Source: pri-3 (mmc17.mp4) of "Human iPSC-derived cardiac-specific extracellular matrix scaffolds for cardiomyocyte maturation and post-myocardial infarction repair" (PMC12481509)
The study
The authors grow fibroblasts as aligned sheets on micro-grooved PDMS, remove the cells, and use the remaining extracellular matrix (ECM) as a scaffold for cardiomyocytes derived from human induced pluripotent stem cells (hiPSC-CMs). They compare matrix from hiPSC-derived cardiac fibroblasts, adult human ventricular (primary) cardiac fibroblasts and human dermal fibroblasts, with collagen-I-coated cover glass.

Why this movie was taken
It is one of a set used to assess contractile function by tracking image deformation. It should show hiPSC-CMs after 7 days on decellularized primary cardiac fibroblast matrix. Single panel; it looks like transmitted light, with no fluorescent marker described for it and no labels. No clock or scale bar is visible; frame interval is not stated. The methods give 704 x 532 µm for analysed images, but this file has another aspect ratio, so its scale is unsure. Overall brightness differs between the first and last frames.

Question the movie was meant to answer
What movement, if any, do the cells show on this matrix, and what are its rate, extent and direction?

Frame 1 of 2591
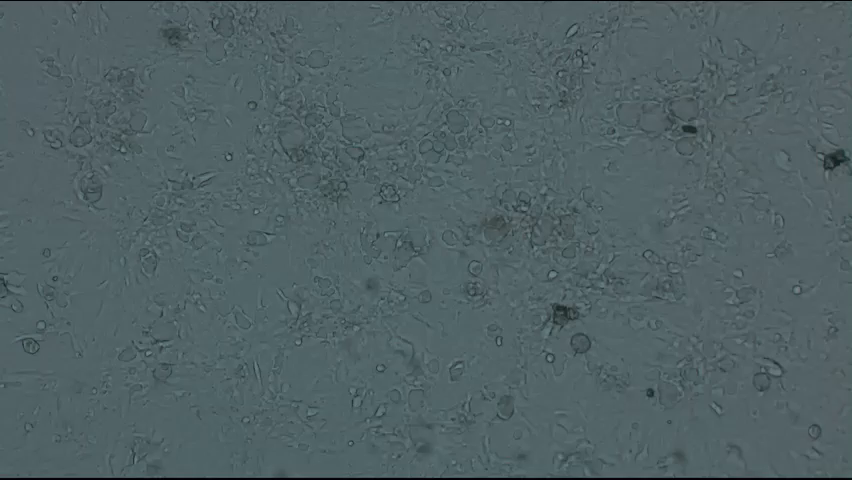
Human iPSC-derived cardiomyocytes have been growing for 7 days on matrix left behind by aligned adult cardiac fibroblasts. From other work, such immature cardiomyocytes fire spontaneously: each action potential admits calcium, the sarcoplasmic reticulum releases more, and myosin pulls on actin until calcium is cleared and the sarcomeres relax. Gap junctions can carry the impulse between neighbours, while integrins anchor the contractile apparatus to matrix proteins such as collagen and fibronectin. An aligned matrix should orient myofibrils and so favour shortening along one axis. The movie tests this mechanically: whether the cells beat, how often, how far they pull the layer, and in which direction.

In this frame the cells form an uneven, low-contrast layer, with crowded patches separated by smoother areas that could be very thin cells or bare matrix. Some outlines are elongated, but no single orientation clearly dominates. Many bodies are rounded; these are probably a mix of poorly spread or dying cells and vacuoles or blebs, and the dark clumps are probably dead-cell debris. Debris attached to the layer could still be carried passively by a beat. Sarcomeres are not resolved, and one still cannot show whether the cells are contracted, relaxed or quiescent.

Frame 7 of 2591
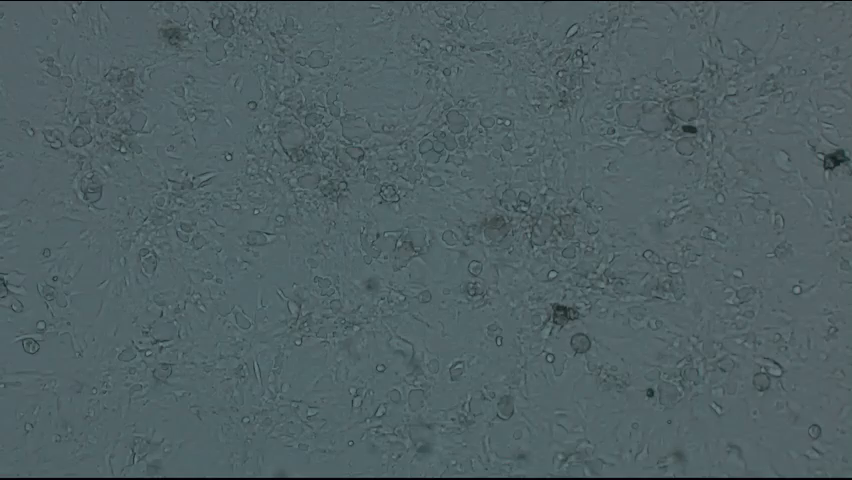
The cardiomyocyte layer holds one posture over these six frames. Rounded cells, spindle-shaped outlines and attached debris keep nearly the same spacing, and no patch is visibly drawn in or let go.

That stillness has two readings. The cells may be in diastole, with cytosolic calcium low and few myosin heads pulling on actin, or they may be held shortened near the top of a twitch, when force changes little for a moment before calcium is cleared. In other work a twitch of hiPSC-CMs lasts several hundred milliseconds, so six frames, about 0.2 seconds if the video runs at 25 to 30 frames per second, would fit inside either phase. The resting posture has not yet been identified, so this stretch cannot say which is true, and it gives no rate or direction.

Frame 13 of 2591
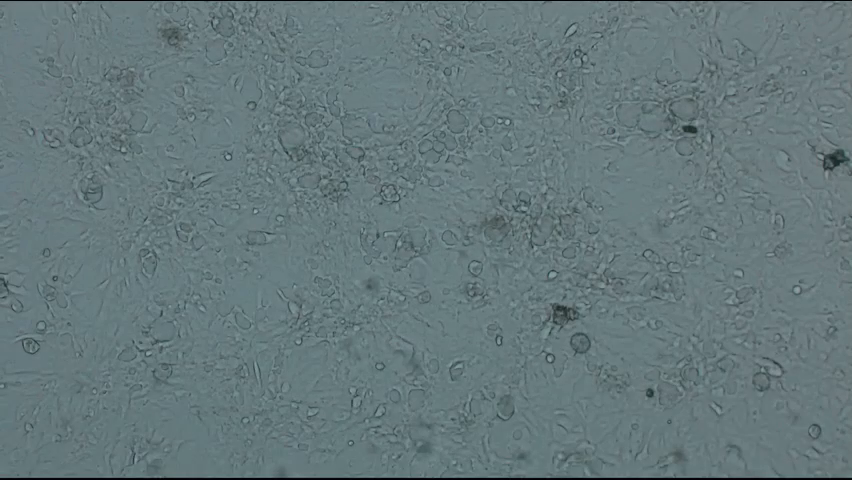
The cardiomyocyte layer probably shifts very slightly further while keeping nearly the posture it opened with; rounded cells in the crowded patch move by a small fraction of their own width. The whole field brightens strongly at the same moment, which is exposure or illumination and makes so small a shift uncertain.

If the shift is real, the cells are carrying active tension, with myosin still pulling and neighbours giving way, and are not simply resting. A layer in diastole should stay put, and a layer at the top of a twitch should next let go. About twelve frames have passed, roughly 0.4 to 0.5 seconds at an assumed 25 to 30 frames per second, so a release would be expected soon if this is a twitch. Rate and direction cannot be read yet.

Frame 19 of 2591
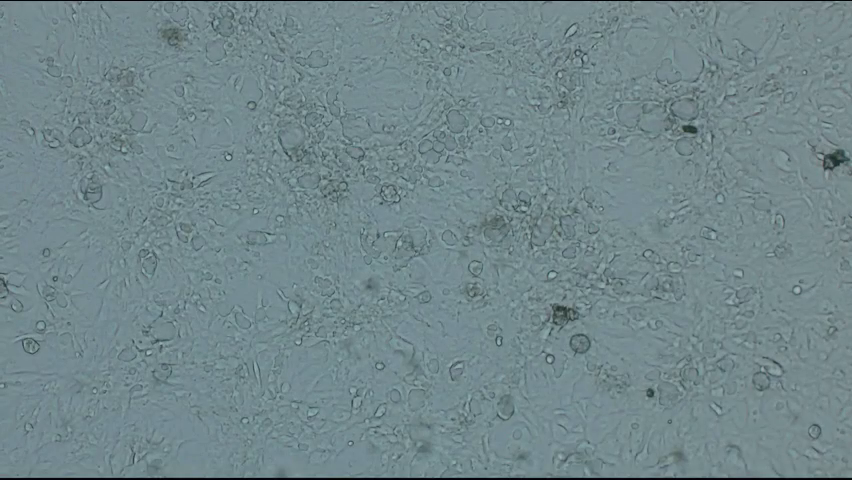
The cardiomyocytes are relaxing. The oval cell in the crowded patch and the rounded cells near the dark particle slide back from the positions they held at the start, each by less than a few percent of a cell length, and they do so in different directions. A whole-field drift would move them all the same way, so this is recoil inside the layer, and it shows that the recording opened with the cells already shortened.

Recoil is what falling calcium should produce. From other work, the sarcoplasmic reticulum pump and sodium-calcium exchange clear calcium, myosin detaches, and stretched neighbours, titin and matrix pull the cells back to length. The heavy dark debris hardly moves, so it is a useful fixed point. One release gives no rate, but it does show that cells in this field generate force and that the matrix lets them shorten and return. The brightening over the field is separate and reports no contraction.

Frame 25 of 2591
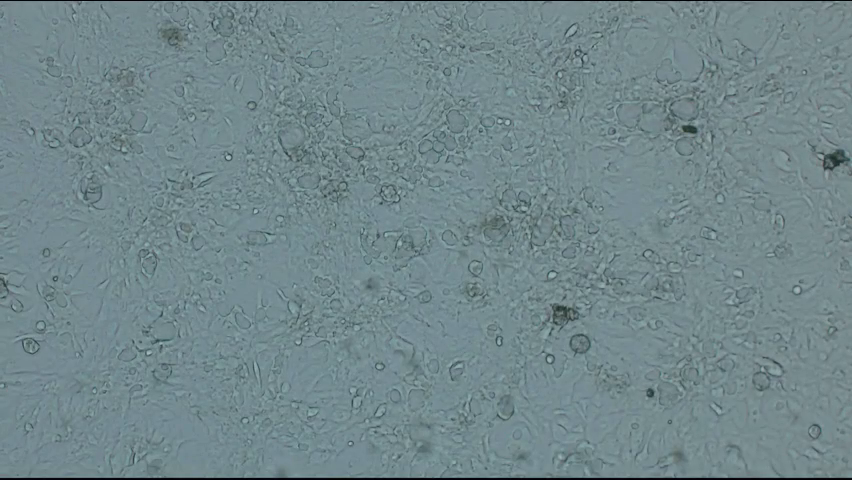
The cardiomyocytes finish relaxing and return almost to their resting positions. By about frame 21 roughly nine tenths of the displacement has gone, and the last few frames bring only a slow, small further return. The main release therefore takes about ten frames, 0.3 to 0.4 seconds at an assumed 25 to 30 frames per second.

That speed fits ordinary calcium clearance and sarcomere relengthening, and is too fast for cells slowly spreading or letting go of the matrix. The small slow tail probably reflects residual crossbridges and viscoelastic return of the layer. Full recoil also shows that the attachments held: cells that had torn loose would not have come back to the same places. The interval between beats is still unknown, since only the end of one twitch has been seen.

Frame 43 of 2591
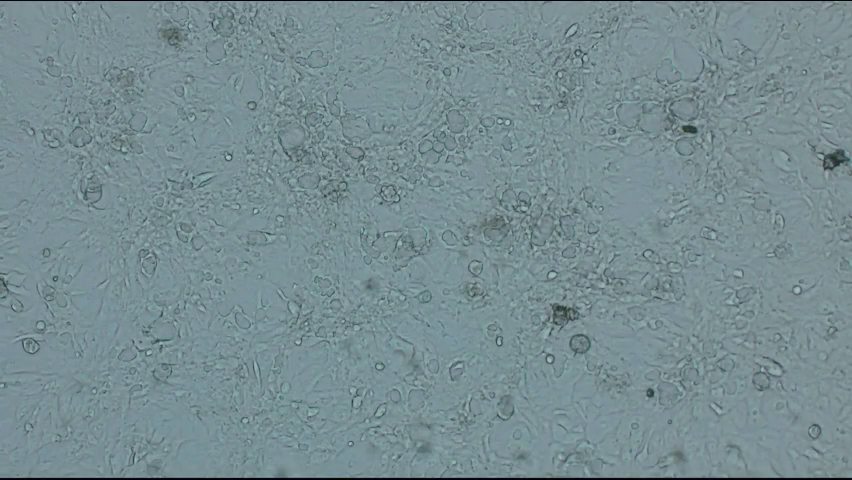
The cardiomyocyte layer is in diastole. Apart from a last slight settling toward rest, the oval cell in the crowded patch, the rounded cells around the dark particle and the elongated cells between patches hold still, so few myosin heads are probably pulling.

The pause follows directly on the relaxation just seen, which makes a rest between spontaneous beats the natural reading. From other work, during such pauses the pacemaker current, calcium release near the membrane and sodium-calcium exchange slowly carry an immature cardiomyocyte back to threshold. Those electrical events cannot be seen here. The pause has so far lasted about 20 frames, 0.7 to 0.9 seconds at an assumed 25 to 30 frames per second, so a second beat would be needed to give a rate.

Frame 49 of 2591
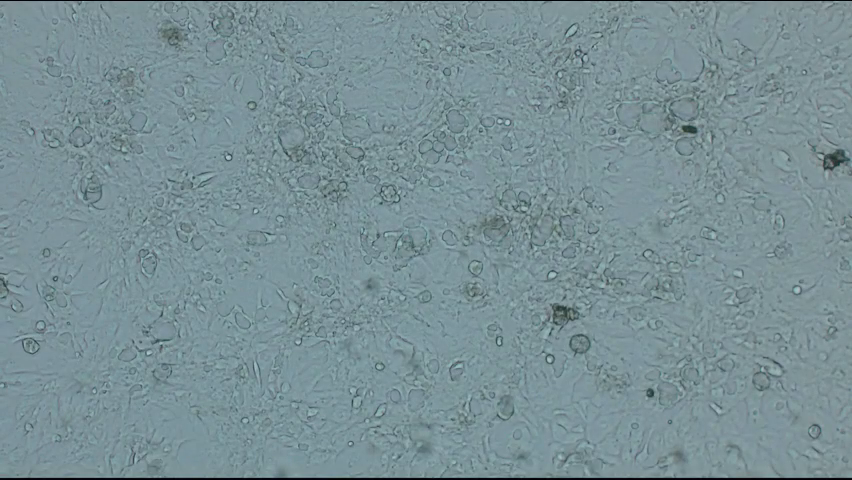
The cardiomyocyte layer stays in diastole. The large rounded bodies and the crowded patch across the smooth gap keep their resting spacing, and the gap neither narrows nor widens.

The calm covers the whole field, patches and gaps alike, so no group of cells is beating on its own during this pause. That would fit cells sharing one rhythm through gap junctions or through mechanical pull on a common matrix, though six quiet frames are weak evidence for it. The rest since the last twitch has lasted close to 30 frames, about 0.9 to 1.1 seconds at an assumed 25 to 30 frames per second, an ordinary diastole for a slowly beating hiPSC-CM culture.

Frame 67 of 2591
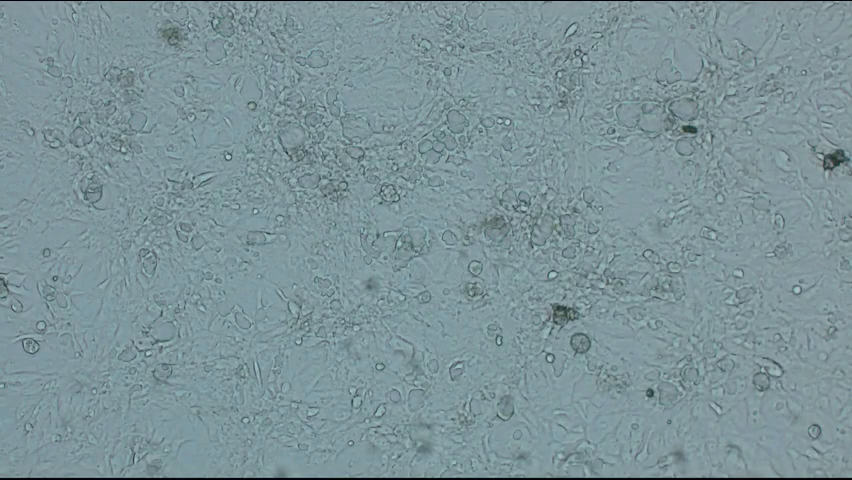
The cardiomyocytes beat again. They rest until about frame 61, then by frame 66 cells over most of the field have moved: the oval cell in the crowded patch, the three rounded cells beside the dark particle and the disc-shaped cell next to the dark clump all shift in the same few frames. The pull develops within about five frames, under 0.2 seconds at an assumed 25 to 30 frames per second, as expected when an action potential triggers calcium release and myosin engages.

The shifts are small, 2 to 3% of the oval cell's length, which is easy to miss by eye. The dark particle and the debris at the edge of the field scarcely move, so this is not a jolt of the stage. About 55 frames separate this beat from the opening one, or 1.8 to 2.2 seconds, giving a first estimate of 27 to 33 beats per minute. The rounded trio and the disc-shaped cell move in different directions, so the pull is local and not along one common axis.

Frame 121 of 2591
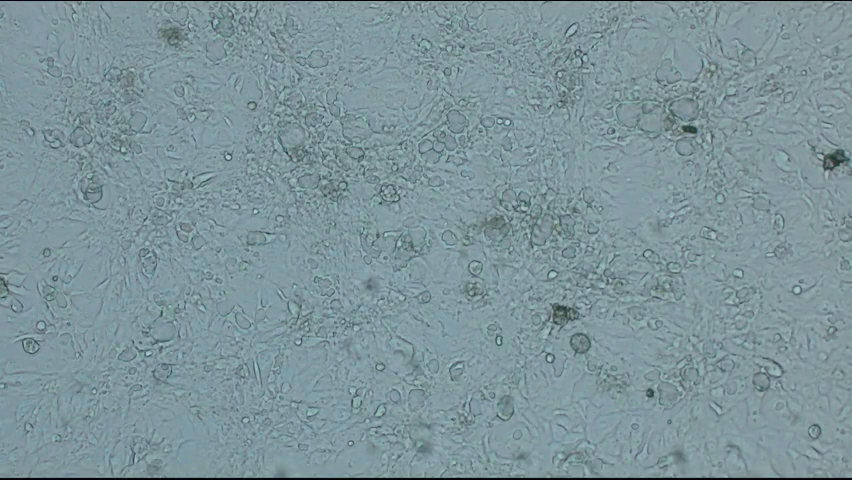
The cardiomyocytes complete one whole cycle and begin the next beat. They let go between about frames 71 and 81, rest for roughly 30 frames, then shorten again by frame 116 and reach full displacement near frame 121. The interval from beat to beat is again about 55 frames, 1.8 to 2.2 seconds at an assumed 25 to 30 frames per second, so the rhythm is regular so far.

The same cells move in the same directions as before, and separate patches move together to within the few frames between views. A shared trigger is the likely explanation: an impulse crossing gap junctions, since cells firing independently would quickly fall out of step. Pull through the matrix may help to synchronise them. Cells return to the same resting places between beats, so each twitch is elastic and leaves no lasting contracture.

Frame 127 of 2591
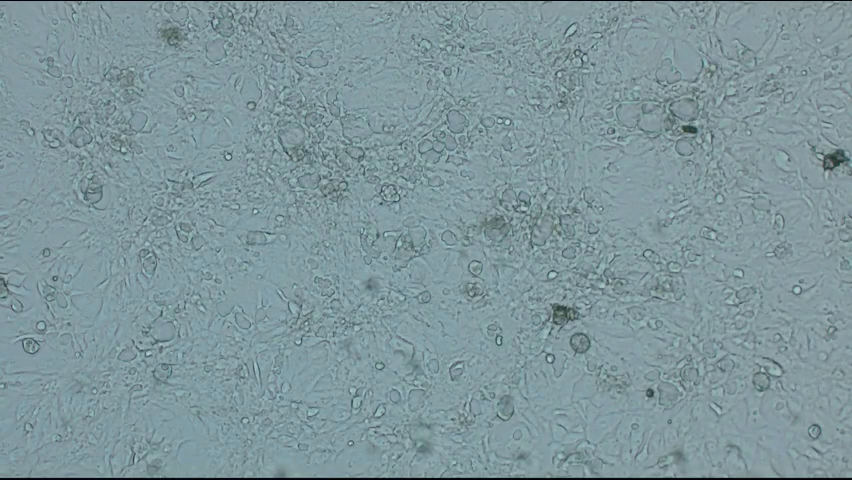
The cardiomyocytes are at the top of a beat and just beginning to relax. They stay shortened through these six frames, with about a fifth of the displacement given back by the end. The crowded patch, the rounded trio and the cells beside the smooth area are all still displaced from their resting places.

Holding most of the shortening for about 0.2 seconds, at an assumed 25 to 30 frames per second, fits a calcium transient that has peaked and is starting to fall, with crossbridges still cycling. Little moves because force is nearly steady at this moment, so two neighbouring frames look alike although the cells are active. This shows how a contracted layer can pass for a resting one if it is not compared with diastole.

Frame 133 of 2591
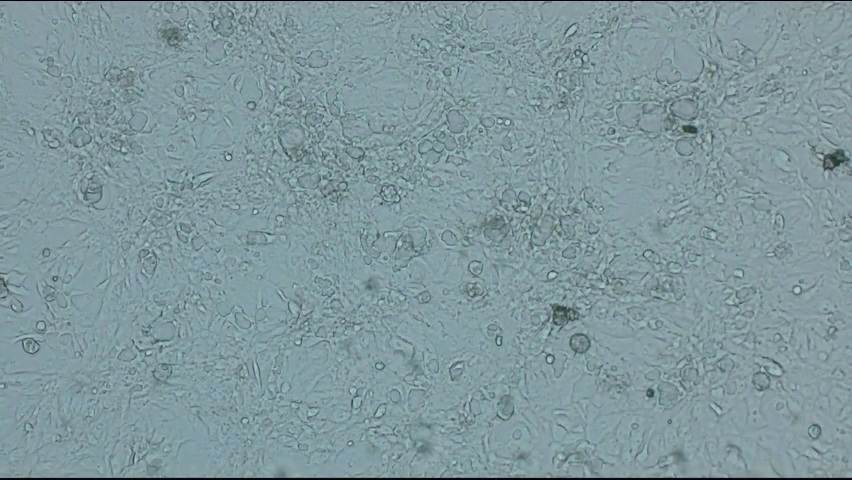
The cardiomyocytes relax quickly. By frame 131 only a fifth or less of the displacement remains, and the crowded patch, the paired cells above it and the cells bordering the smooth area slide back toward their resting spacing together.

Most of the return takes about five frames, around 0.2 seconds at an assumed 25 to 30 frames per second. From other work, that pace is set mainly by calcium uptake into the sarcoplasmic reticulum and export through sodium-calcium exchange, followed by elastic recoil of the sarcomeres and the layer around them. The recoil is not equally large everywhere: some patches travel clearly while smoother areas barely move, which suggests that force-producing cells are clustered or that thin cells are firmly held by the matrix.

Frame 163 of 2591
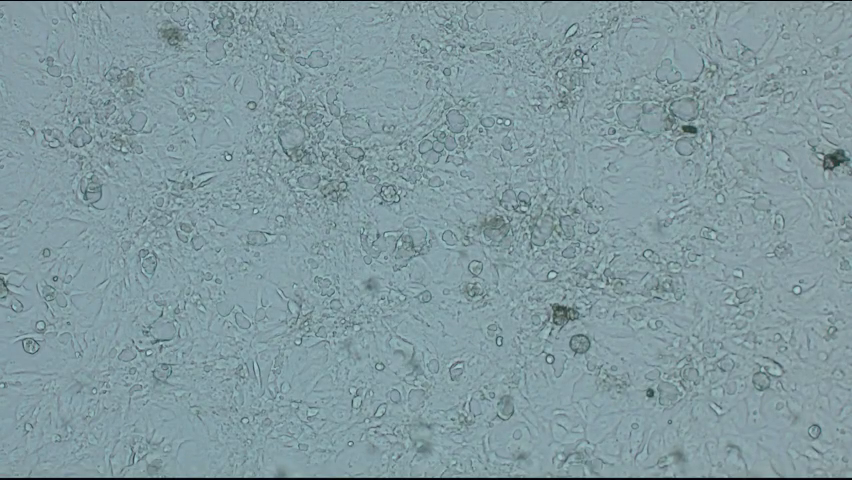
The cardiomyocytes finish relaxing within the first few frames and then rest. The round cell touching the elongated one, the boxy cell in the smoother area and the crowded patches all return to the places they held before the beat and stay there.

This diastole again lasts about 30 frames so far, a little over a second at an assumed 25 to 30 frames per second. During it the cells probably reload the sarcoplasmic reticulum and drift back to threshold, though neither calcium nor voltage is reported here. Returning to the same positions after each beat means that attachment to the matrix and to neighbours is being loaded and unloaded without slipping.

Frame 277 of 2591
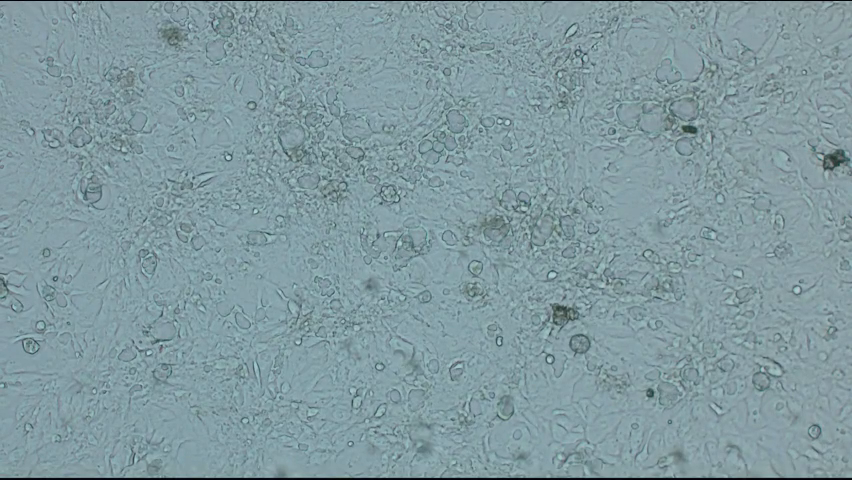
The cardiomyocytes beat twice in this stretch, near frames 171 to 176 and 226 to 231, and are back at rest at its end. Each time the same patches are displaced in the same directions and recoil fully, while the dark debris stays put.

The beats remain about 55 frames apart, 1.8 to 2.2 seconds at an assumed 25 to 30 frames per second, or 27 to 33 per minute, a plausible spontaneous rate for hiPSC-CMs. An earlier study of hiPSC-CMs on matrix from aligned hiPSC-derived cardiac fibroblasts reported slower beating, 3.26 seconds per beat (PMC10669368). Whether the two differ biologically cannot be judged while the frame rate of this video is unknown.

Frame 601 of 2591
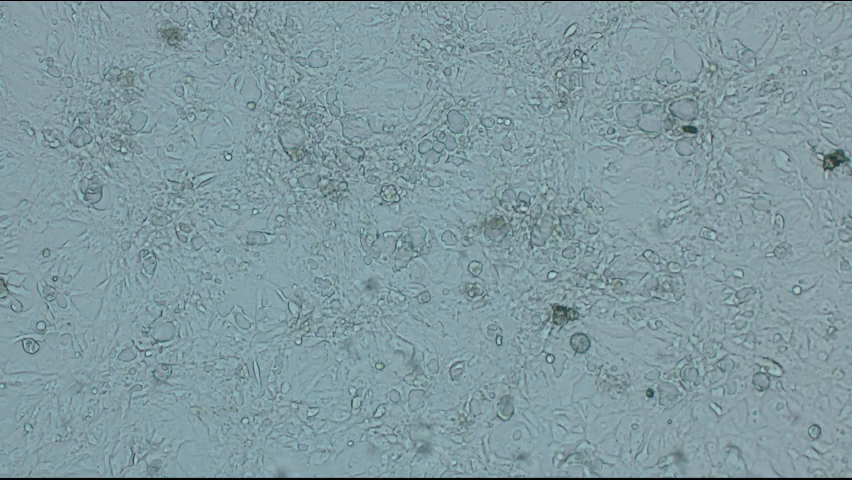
The cardiomyocytes keep a steady spontaneous rhythm, with seven beats here, near frames 286, 336, 391, 431, 486, 541 and 591. The last frame falls within the seventh beat, with the cells still mostly shortened.

Most intervals are 50 to 55 frames, with one near 40, or about 1.3 to 2.2 seconds at an assumed 25 to 30 frames per second. The intervals are not identical, so the motion cannot be a repeating fault of the recording; such variability is expected of spontaneously firing cells. The displacement is much the same from beat to beat, which suggests that each pause is long enough for calcium stores to refill. A cell shortens for about a quarter of each cycle, so widely spaced views mostly catch diastole.

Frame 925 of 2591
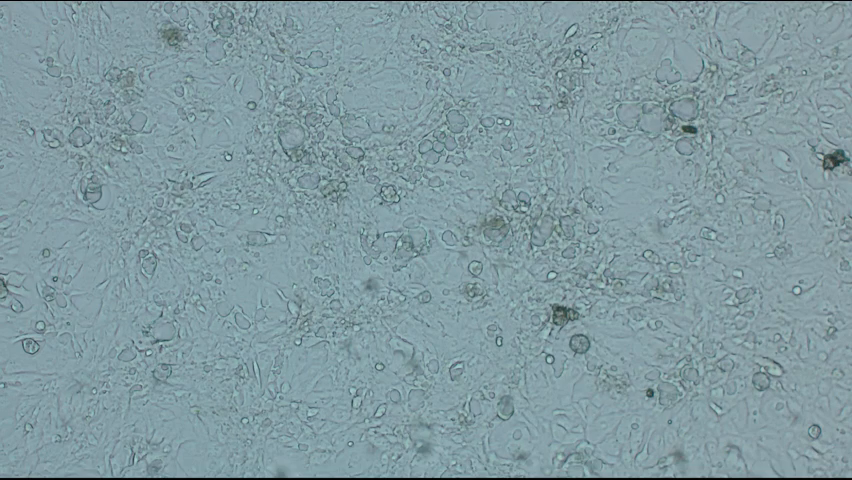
The cardiomyocytes beat six times here, near frames 651, 701, 743, 786, 836 and 886, and end in diastole. The clustered rounded cells and the oval cell in the neighbouring crowded patch are displaced and return with every beat.

The intervals range from about 40 to 60 frames, so the pace drifts a little faster and then slower around the same mean. Patches separated by smooth gaps join every beat, so the gaps are crossed somehow: thin cells that are hard to see may carry the impulse, or the matrix may pass on the pull. The smooth areas themselves hardly move, which fits thin, well-anchored cells that conduct or transmit more than they shorten, although bare matrix would look the same.

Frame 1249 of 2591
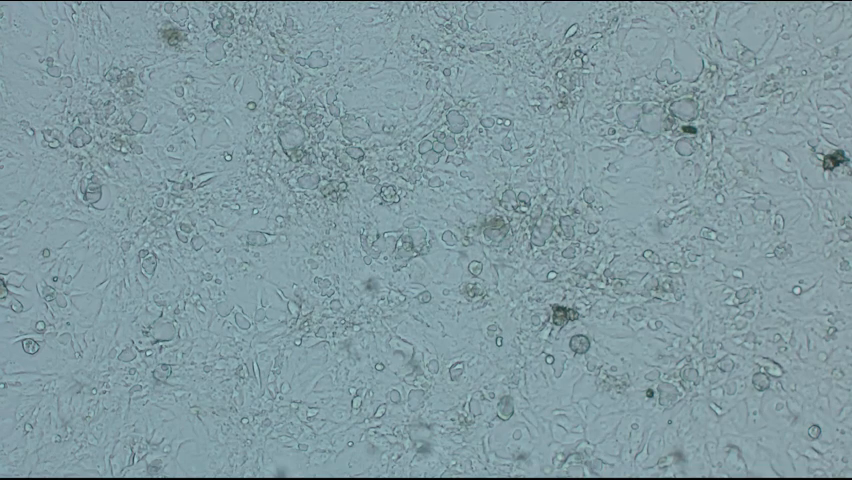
The cardiomyocytes beat seven times here, near frames 943, 986, 1036, 1086, 1121, 1161 and 1216, and end in diastole. Two short intervals in a row, about 35 to 40 frames, are followed by a longer one near 55 to 60.

Such clusters of quick beats, then a pause, are common in spontaneously firing cultures, and probably reflect small changes in how fast the pacemaking cells reach threshold, or two sites competing to lead. All patches quicken and slow together, which favours one shared rhythm over independent local ones. The displaced cells keep the same directions through these changes in pace, so the pattern of pull is set by how the cells are arranged and anchored, not by the rate.

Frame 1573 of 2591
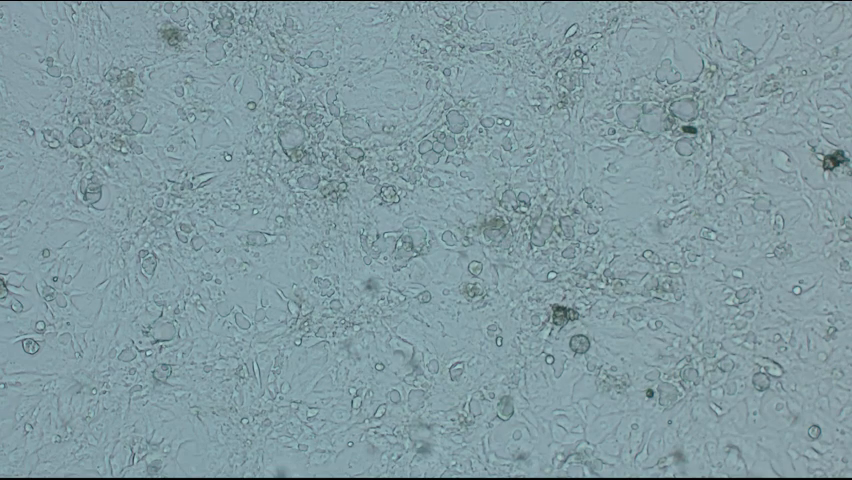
The cardiomyocytes beat six times here, near frames 1276, 1326, 1376, 1426, 1483 and 1531, and end in diastole. In the crowded patch the oval cell moves by 2 to 3% of its length at each beat and comes back, while the neighbouring debris clump is tugged only slightly.

The rhythm is at its steadiest, with most intervals near 50 frames, about 1.7 to 2 seconds at an assumed 25 to 30 frames per second. Amplitude has not changed since the early beats, so there is no sign of fatigue, of calcium stores running down, or of contracture. The debris moves less than the cells beside it, so it probably touches the layer loosely or at few points.

